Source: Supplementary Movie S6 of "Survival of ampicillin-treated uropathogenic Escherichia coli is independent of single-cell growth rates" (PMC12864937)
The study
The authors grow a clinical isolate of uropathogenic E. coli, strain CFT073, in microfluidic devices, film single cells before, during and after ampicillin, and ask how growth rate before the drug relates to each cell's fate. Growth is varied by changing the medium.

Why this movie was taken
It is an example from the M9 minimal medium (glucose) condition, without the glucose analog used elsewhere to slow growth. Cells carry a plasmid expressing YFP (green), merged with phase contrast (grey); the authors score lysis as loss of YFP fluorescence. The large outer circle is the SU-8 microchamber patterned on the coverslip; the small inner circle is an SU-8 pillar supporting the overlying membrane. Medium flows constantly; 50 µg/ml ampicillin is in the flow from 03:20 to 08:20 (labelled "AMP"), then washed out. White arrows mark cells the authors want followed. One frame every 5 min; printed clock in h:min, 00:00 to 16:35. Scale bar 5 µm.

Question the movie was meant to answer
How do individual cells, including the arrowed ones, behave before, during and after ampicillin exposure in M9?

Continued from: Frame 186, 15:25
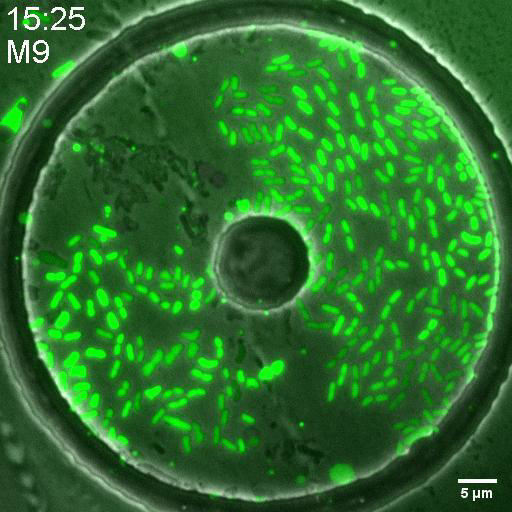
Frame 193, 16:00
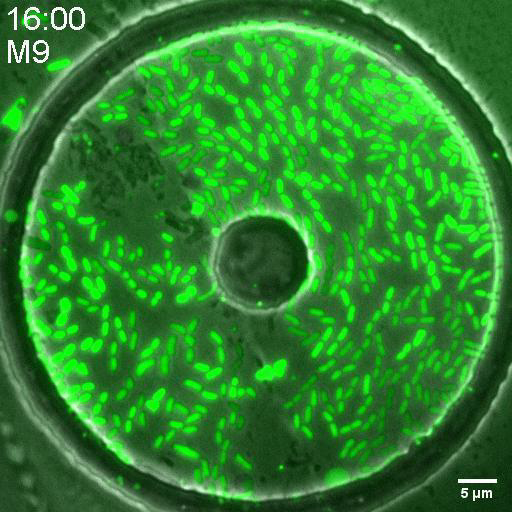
The walled pair's descendants are still in unslowed growth and now hold most of the chamber, very roughly 300–340 short rods, about what the 80-minute doubling predicts. Rods repeatedly elongate, constrict and separate, so wall extension and septation remain coupled even as space runs out. Their upper front advanced about 15 µm, slightly faster toward the end, against about 5 µm for the lower front. That asymmetry suggests flow or freer space helps one side. Bright residual bodies by the pillar and a dark ghost were carried ahead of the upper front, whose cells now crowd against the debris.

Near the upper-right wall, rods have become so dense that they appear to overlap, perhaps starting a second layer as lateral pushing is blocked.

At lower left, the recovered population rose to roughly 150 and spread up the wall, mostly as ordinary rods. The large body at its inner edge became more lobed with only slight enlargement, so orderly division there is unproven. The two populations are closing the gap below the pillar.

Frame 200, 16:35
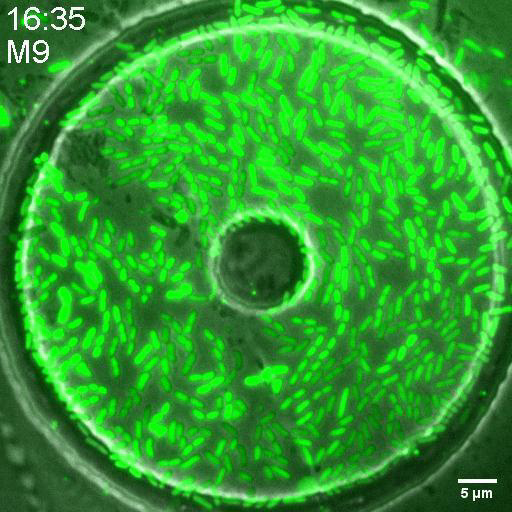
The dividing survivors have outgrown their chamber and are squeezing out over its rim. The two recovered populations now meet below the pillar, and rods are too crowded to count reliably. The upper front pushed rapidly into the ghost debris until about 16:20, compacting it against the wall, then nearly stalled. At about that time rods appeared in the rim, most clearly beside the densest upper-right region, then beyond it by 16:30–16:35. Rods also ring the pillar's edge, so growth pressure has probably lifted the overlying membrane, opening gaps and relieving the push on the front. A focus shift may exaggerate the change.

The lobed bright body below the pillar lengthened from about 4 to 5.5 µm and now resembles crossed rods, favouring growth with incomplete separation.

The lone cell outside the chamber never grew, and no YFP is left there, only a small bright spot. The signal had faded gradually rather than in one step, so bleaching or slow leakage without new synthesis fits better than lysis. Persistence in this movie is shown only by the few lineages that regrew.

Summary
Until ampicillin arrived, all E. coli lineages in the chamber grew as short rods, doubling in roughly 60–70 minutes. From 03:20 the drug, known to acylate penicillin-binding proteins, uncoupled elongation from division. Cells lengthened, and from about 04:00 they lost YFP asynchronously. Some emptied within one 5-minute frame and others leaked slowly, while many first extruded sealed blebs or spheres, as expected when turgor pushes membrane through wall gaps. Lysis slowed after about 07:00 but continued for hours after washout at 08:20, probably because wall repair lagged.

A short pair by the right wall crept from about 5 to 6.5 µm under the drug without dividing, resumed clear growth from about 09:30 and divided into separate short rods by 12:00. Fragments from wall-deficient bodies at lower left also proliferated and became mostly rod-shaped by 13:55–16:00. The large parent bodies ruptured by 12:05 and 14:00. By 16:35 the two populations had met and cells were spilling over the chamber rim.

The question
The movie largely answers this. Before the drug, all three arrowed groups (00:00) grew and divided. During it, most descendants elongated, blebbed or lysed (04:00–08:20). Yet each arrowed group contained ancestors of survivors. The right-hand pair comes from the arrowed chain and nearly stopped growing under ampicillin. The wall fragments come from an angular body whose parent rod belonged to the arrowed bright wall lineage. The inner fragments come mainly from the lobed body, which arose in the arrowed pillar colony. Crowding leaves the exact mother cell uncertain in the last two. So growing cells can survive ampicillin in M9, either by slowing down or by passing through a wall-deficient state, and dormancy before treatment was not required. The only obvious non-growing cell, outside the chamber, never regrew and lost its YFP by about 14:00. Individual pre-drug growth rates were not measured, so the link between rate and fate remains open.

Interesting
Wall-deficient bodies may be a route to survival. The lobed body enlarged and gained YFP (10:25–10:55), and shed fragments multiplied and mostly regained rod shape (11:25–16:00). Another E. coli study also saw growing ampicillin persisters either arrest or continue as L-form-like cells, whose detached pieces became rods (PMC12074638). Elsewhere, E. coli L-forms reverted to rods in a shallow space, in hypertonic medium (PMC7991099), so confinement here may help. Proliferation is clear, but the absence of wall is only inferred. Fluorescent D-amino acid labelling with lineage tracking would test it.

Compartment size or connectedness may decide late death. Both large bodies emptied through all connected lobes at once (12:05, 14:00), while many sealed pieces survived. One shared cytoplasm is likely, but a size effect is uncertain because flow also moved debris. Photobleaching one lobe would test connection, and varying osmolarity and flow would test what causes rupture.

YFP separates from viability in both directions. Intact rods held YFP without growing for hours after washout, and one vanished around 15:00. The cell outside faded gradually with no visible rupture. A bleb on the lower right swelled with no gain in total YFP (10:10–10:20), unlike the growing lobed body. YFP scoring could therefore delay, miss or mistime deaths. I am confident of the separation, not the state. Membrane-potential dyes, propidium iodide and longer imaging would distinguish these.

